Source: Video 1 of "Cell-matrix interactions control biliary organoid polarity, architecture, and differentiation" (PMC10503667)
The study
The authors grow 3D biliary organoids from human liver tissue. Embedded in a basement membrane gel, these form spheroids around an internal lumen, with the apical side of the cells facing the lumen and the basolateral side touching the gel. The authors test how contact with the matrix affects organoid architecture, polarity and differentiation.

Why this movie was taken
To follow living organoids over time after the surrounding matrix is taken away. Previously embedded organoids were removed from the gel, labelled with CellMask Orange (a vital dye that marks the plasma membrane; brighter means more dye signal) and live recorded for 10 hours. One greyscale panel, 49 frames, 512 by 512 pixels. If the frames evenly span the recording, they are about 12.5 min apart, but the interval is not stated. No clock or scale bar is visible in the two frames seen; the genotype, microscope and optical plane are not stated for this movie.

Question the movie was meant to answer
Does the shape or arrangement of the organoid change after matrix removal, and if so, how and when?

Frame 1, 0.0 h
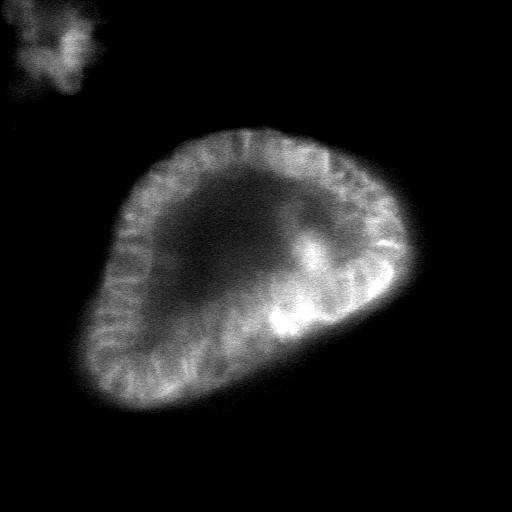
Biliary organoids rebuild the bile duct lining: cholangiocytes form a closed epithelium, joined along their lateral membranes, with apical surfaces facing a lumen and basal surfaces facing outward. In such epithelia, integrins binding laminin and collagen help tell each cell which side is basal, tight junctions seal the lumen, and ion transport with osmotic water flow helps keep it inflated. Here the gel is gone, so the basal surface faces medium, and the experiment asks whether the cells can hold this arrangement without that cue. In other epithelial cysts and organoids, matrix loss can reverse polarity so that the apical side faces out, but CellMask marks all plasma membrane and cannot identify apical from basal by itself.

At the start, the organoid still has its embedded architecture: one closed wall, apparently a single layer of tall cells, whose lateral membranes run like spokes across it around a large lumen. The organoid is elongated and flattened along one side rather than spherical, perhaps from release or partial deflation. Dye is strongest in part of that flatter wall and in a mass protruding into or lying within the lumen; these could be damaged, dye-loaded cells, shed cells or an infolded wall cut obliquely. No opening is visible in this plane.

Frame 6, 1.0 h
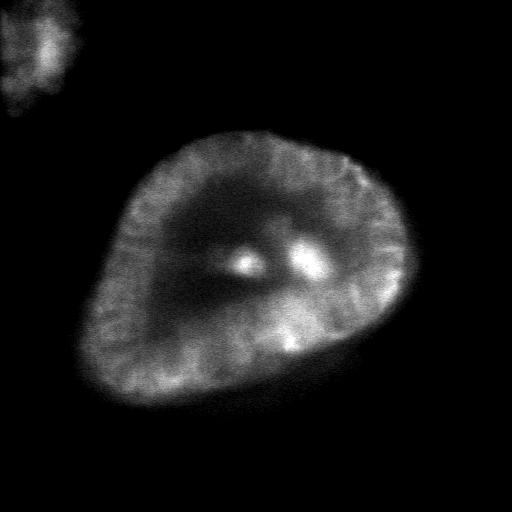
For this first recorded hour without gel, the epithelium holds its embedded arrangement: the wall stays closed around a large lumen, so cell-cell junctions and the cells' existing polarity are probably enough to keep it together for now. The flatter side bows slightly outward, while the opposite wall thickens toward the lumen near the blunt end and its outer contour flattens. This modest reshaping could reflect relaxing tension once the gel no longer restrains the basal surface, or a slight tilt of the organoid.

In the lumen, a second dye-rich body appears faintly by 0.2 h, sharpens by 0.6 h and shifts toward the first. Its gradual appearance away from any wall suggests material drifting into the plane rather than a cell extruding here. The original mass now stands clearer of the wall, making shed, probably dying cells likelier than an infold. Lateral membranes blur in places, from defocus or dye uptake; junction loss cannot be inferred.

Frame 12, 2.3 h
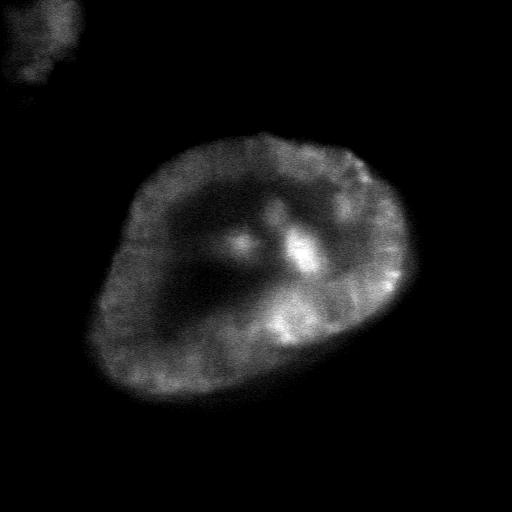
The epithelium is beginning to contract slightly, but it stays closed around a large lumen. The narrower end and the flatter wall move inward, mostly in the last half hour, while the blunt end holds its position. The outward bow of the flatter wall noted earlier therefore does not continue. Small angles on the outer contour suggest uneven tension, perhaps actomyosin pulling against a basal surface no longer braced by gel. Slow fluid loss from the lumen or a tilt of the organoid would look similar, and nothing here shows polarity reversing.

A third, rounded body becomes distinct between the wall and the largest luminal mass, probably a shed cell or fragment coming into focus. Near the blunt end, a compact swelling on the luminal side of the wall also grows clearer; it could be a cell rounding up or a fold. Membrane signal dips everywhere at 2.3 h, including in the neighbouring fragment, so this fading is not evidence of local membrane loss.

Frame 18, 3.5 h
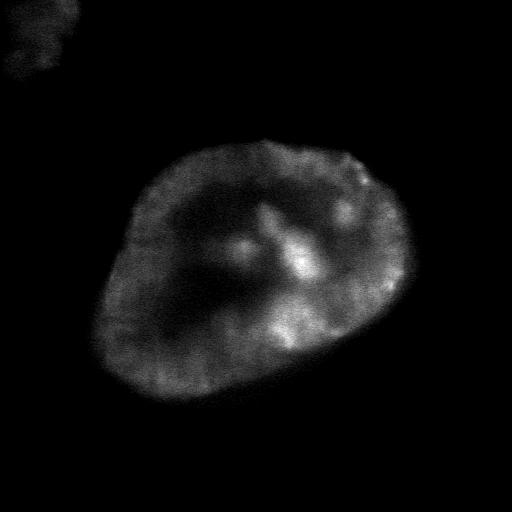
The epithelium mostly holds its shape, and the slight contraction noted earlier continues only slowly: the outline loses roughly 2 to 3% while the wall stays closed and the lumen large. The small downward shift of the upper wall is shared by the luminal bodies, so part of the change is movement or tilt of the whole organoid rather than further fluid loss or contraction. Cell-cell adhesion probably still supports the wall, and no polarity change can be read from this dye.

The clearest change is in the lumen. From about 2.7 h the third body extends toward the largest mass, and by 3.5 h the two appear joined. Shed cells could be sticking together, perhaps through mucus or debris, though overlap in depth would look the same. The swelling near the blunt end becomes a compact body, set off more clearly from the wall. This now favours a rounded cell over a fold, possibly one extruded apically, but a focus shift could also separate it.

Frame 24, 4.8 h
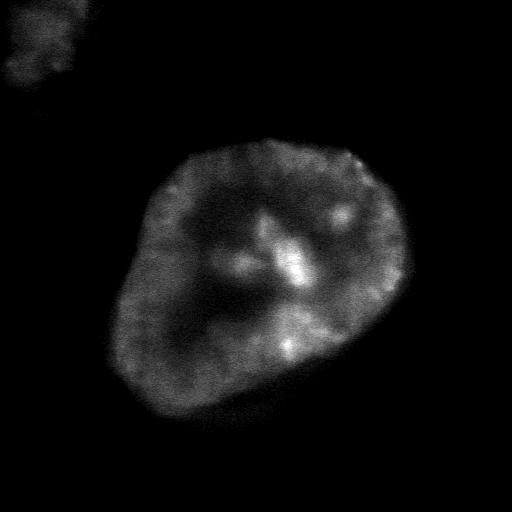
The organoid is mainly turning, with its narrow end swinging around a nearly still blunt end, while slow contraction continues at about the earlier pace. From about 4.0 h the long side opposite the flatter wall moves inward, but the flatter wall near the narrow end moves outward over the same time. The long axis turns by roughly 6 to 9 degrees, and the outline loses only about 2 to 3% of its area. The luminal bodies shift with the walls, more so farther from the blunt end, as expected for a turn.

The long side also straightens to a slight hollow and its shoulder becomes more angular, so the wall bends a little as well as turning. It stays about as thick as before, so its cells are not growing taller. Actomyosin tension on the unbraced basal surface or slow fluid loss could drive this bending.

The two joined luminal bodies stay in contact, and the second draws closer to them, perhaps as shed cells are crowded together. The wall remains closed, with no sign of eversion. Dimming around 4.0–4.4 h also affects the neighbouring fragment and recovers, so it is not membrane loss.

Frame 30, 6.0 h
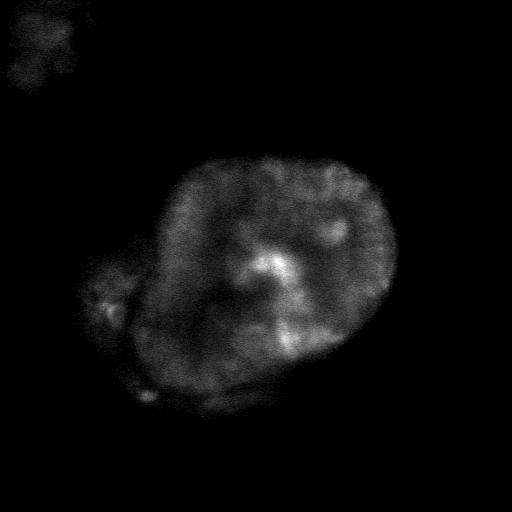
The epithelium is contracting faster and rounding up, and its lumen is closing down. Contraction quickens soon after 4.8 h: by 5.4 h the outline has lost about 7% of its area and the dark luminal area has roughly halved, and by 5.6 h the outline is about 12% smaller. By 6.0 h the narrow end and long side have pulled in, the upper wall has sunk and flattened, and the small contour angles have smoothed. Toward the blunt end the lumen fills with diffuse membrane signal, so its inner border is hard to trace. Actomyosin tension together with luminal fluid loss could do this, but a tilt or focus shift that cuts the wall obliquely probably contributes.

The largest luminal mass bends into an arch, meeting the second body and apparently reaching the dye-rich flatter wall. This reopens the infold explanation I had judged less likely, though crowded shed cells could also bridge the gap.

Outside the long side, a small body appears at 5.4 h clear of the wall and grows in every frame, touching the wall by 5.8 h and forming a clump beside it by 6.0 h. A thin layer also hugs the outside of the flatter wall and narrow end, with a bright point at the tip by 6.0 h. Steady growth on two sides suggests tissue entering the plane, perhaps cells or luminal contents emerging from an opening out of view; passing debris is less likely. No rupture is visible.

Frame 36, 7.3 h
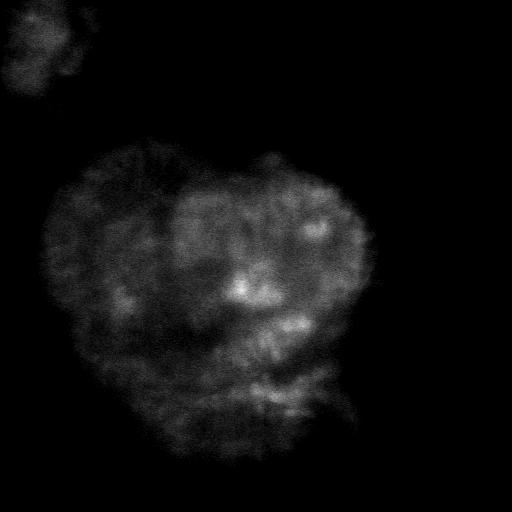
The epithelium now appears to be turning outward, the first good evidence of eversion. The clump outside the long side spreads quickly from 6.0 to 6.5 h into a broad cellular layer, continuous with the one beneath the flatter wall, cupping the narrow end. By 6.9 h it has a rounded edge with faint spoke-like membranes, like an epithelial sheet, and it changes more slowly afterward. Dye-rich material lies where its lower lobe faces the flatter wall, and by 7.3 h a thin spur projects from that edge, so this margin is probably still moving.

The original closed wall loses its narrow end as this layer grows, which suits a sheet peeling back through an opening out of plane, perhaps pulled by actomyosin tension without basal anchorage. In human enteroids, ECM removal makes the epithelium evert as a unit [PMC6391775]. No opening is visible here, so a tilt exposing a hidden lobe, or a second organoid attaching, remains possible. Eversion would bring the apical side outward, but CellMask cannot confirm it.

Inside, the luminal arch shortens into a compact mass and separates from the dye-rich wall by 6.7 h. This favours shed cells over an infold, though a fold leaving the plane would look the same.

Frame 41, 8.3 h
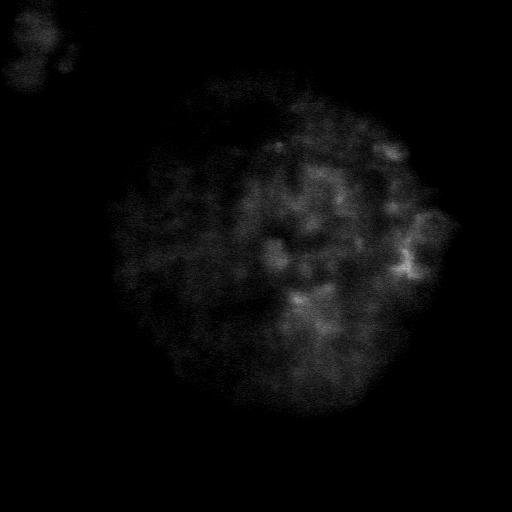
The epithelium is wrapping outward around its former self, which strengthens the case for eversion. The new outer layer first fills the notch beside the flatter wall by 7.7 h, then sweeps over the upper wall and blunt end, so by 8.1 h one rounded outline nearly encloses the older, brighter epithelium. The whole outline is then about 45% larger than at 5.4 h, so tissue is spreading into this plane and simple contraction cannot explain it. Actomyosin tension may drive the sheet's rolling while intact junctions pull neighbours along; in MDCK spheroids, activating RhoA is enough to cause collective eversion [PMC13405224]. The dark gap beneath the upper rim would then be trapped between basal surfaces rather than being the old lumen, though the dye cannot show that.

A round, dye-rich body lies just outside the upper wall by 7.5 h, meets the advancing rim at 7.9 h and is no longer distinct at 8.1 h. It is probably a shed cell or expelled luminal content, as everting enteroids expel theirs [PMC6391775]. At 8.3 h a branched, dye-rich patch protrudes near the former blunt end, where the advancing edges seem to converge; it could be crowded cells at a closing rim or cells being expelled. Other dye-rich bodies remain central. A second organoid attaching now seems less likely, but the organoid is also drifting and may be tilting, and the late dimming partly reflects focus or dye signal.

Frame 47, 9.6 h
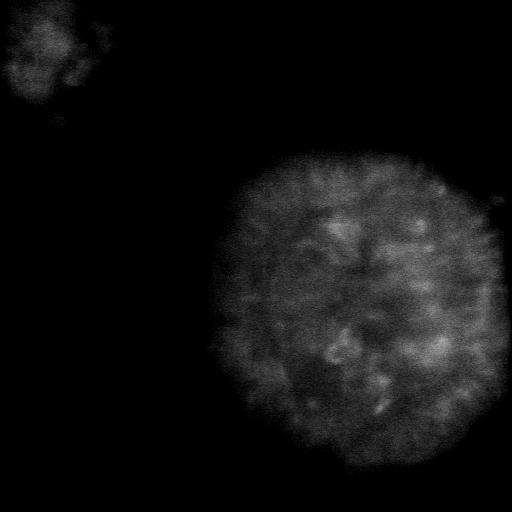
The eversion is probably nearing completion: the epithelium now forms one rounded outer layer with fine radial membranes around a crowded interior, and the large lumen is gone from this plane. The branched patch at the presumed closing rim becomes ragged points by 8.5 h. By 8.8 h a bright body sits just outside it, favouring cell or debris expulsion, though rim closure could occur alongside. A dimmer body remains beside the outline afterward.

The whole organoid has been drifting since before 8.3 h, and between 8.8 and 9.4 h it moves much farther and turns in the plane by roughly 40 degrees, most of it by 9.0 h, while the neighbouring fragment stays put. It therefore rolls or slides, perhaps as uneven tension is released or its footing on the dish changes. It settles by 9.4 h and becomes slightly more compact, consistent with continued actomyosin tension, though the turn brings a different section into view. The clearer spokes may partly reflect better focus.

Small dark gaps inside could be fluid trapped between basal surfaces: in a fixed apical-out organoid from the same study, laminin lines the inner cavities. Remnants of the old lumen remain possible. The arrangement fits an apical-out organoid, but proving it needs apical and basal markers.

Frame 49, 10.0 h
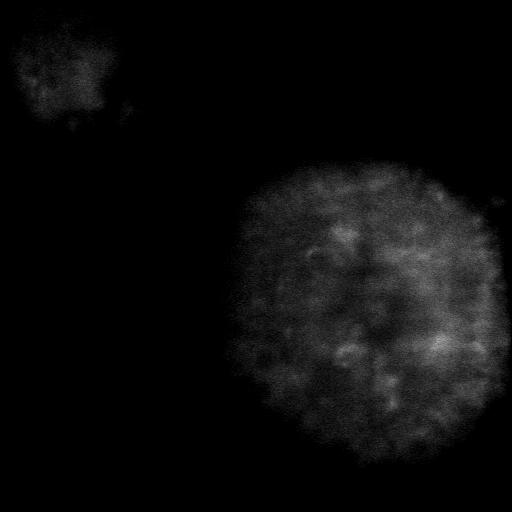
The epithelium has settled into its new compact form. The rounded outer layer persists, and the dye-rich bodies inside, including a small ring-like one, stay in nearly the same arrangement. The outline draws in, mostly on the dimmer side, and its lower notch softens. It is about 4% smaller by 9.8 h without dimming, so residual actomyosin tension could still be compacting the tissue. The further shrinkage by 10.0 h comes with general fading, and part of the organoid lies beyond the field, so its true size is uncertain. The central dark gap stands out slightly more; it is perhaps fluid between basal surfaces, and no large lumen reopens in this plane.

Over the 10 hours, the organoid first held its embedded shape with slow contraction, contracted faster from about 4.8 h, reorganised quickly from about 6 to 8.3 h, then stabilised. The delay could mean that junctions held the old architecture until tension overcame it. Eversion remains the best explanation, but polarity reversal itself is not shown.

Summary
Cholangiocytes in a biliary organoid form a closed epithelium around a lumen. Junctions hold the cells together, while contact with matrix normally helps define their basal side. With the gel gone, this organoid kept its embedded arrangement at first: at 0.0 h, tall cells with spoke-like lateral membranes surrounded a large lumen. Through 4.8 h the wall stayed closed, contracted slowly and turned slightly. From about 4.8 h contraction quickened: by 5.6 h the outline was about 12% smaller, and the lumen was narrowing as a cellular clump grew outside the long side from 5.4 h. From 6.0 to 8.3 h this clump became a layer that spread around the older epithelium, probably the wall turning outward. A round body, probably shed or expelled, lay outside the upper wall from 7.5 to 7.9 h. A branched patch formed near the former blunt end, and a body lay outside it by 8.8 h. The organoid then turned and slid before settling as a compact, rounded form by 10.0 h. Actomyosin tension, acting through intact junctions, may have driven the change, but neither was measured.

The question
The movie answers this partly. It shows clearly that the arrangement changes after matrix removal: an elongated epithelium with one large lumen (0.0 and 2.3 h) becomes a rounded, crowded structure without a large lumen in this plane (10.0 h). The timing is also clear for this organoid: slow change for about 5 h, faster contraction, fast reorganisation from about 6 to 8.3 h, then settling. How it happens is less certain. Eversion best explains the spreading layer (6.0 and 8.3 h); the authors' caption also names folding and eversion, and suspended human enteroids show stages of eversion at 6–8 h [PMC6391775]. No opening is seen, however, and rotation, a hidden lobe or an attaching organoid could contribute. CellMask cannot show polarity reversal: in the study's bacterial co-culture movie, an apical-out organoid with the same dye also shows a closed wall around a darker interior with bright bodies. One organoid without an embedded control cannot prove that matrix loss was the cause.

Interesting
Delayed, fast reorganisation. Hours of slow change precede about two hours of rapid spreading, which could mean tension must cross a threshold. Simple loss of residual basement membrane is a less obvious trigger: in MDCK spheroids, eversion driven by RhoA needs laminin and α6β4 integrin [PMC13405224], and a fixed apical-out organoid from this study has laminin lining its inner cavities. I am confident of the timing, but not of the cause. Inhibiting myosin II or ROCK, blocking α6 integrin, and returning matrix at different times would test it.

Strongly labelled bodies in a closed lumen. Dye added outside marks a luminal mass from 0.0 h, so the barrier may leak or have a hidden opening, which could also be where eversion begins. This is only a guess: labelling may have followed temporary damage during release, dead cells take up dye readily, and the apical-out organoid in the co-culture movie also has bright inner bodies. Fluorescent dextran with 3D imaging and a death marker would test it.

A possible closing rim. The branched patch at 8.3 h and the later outside body could mark edges fusing, cells being expelled, or both. My confidence is low to moderate. Light-sheet imaging of F-actin, ZO-1 and a death marker would separate these.

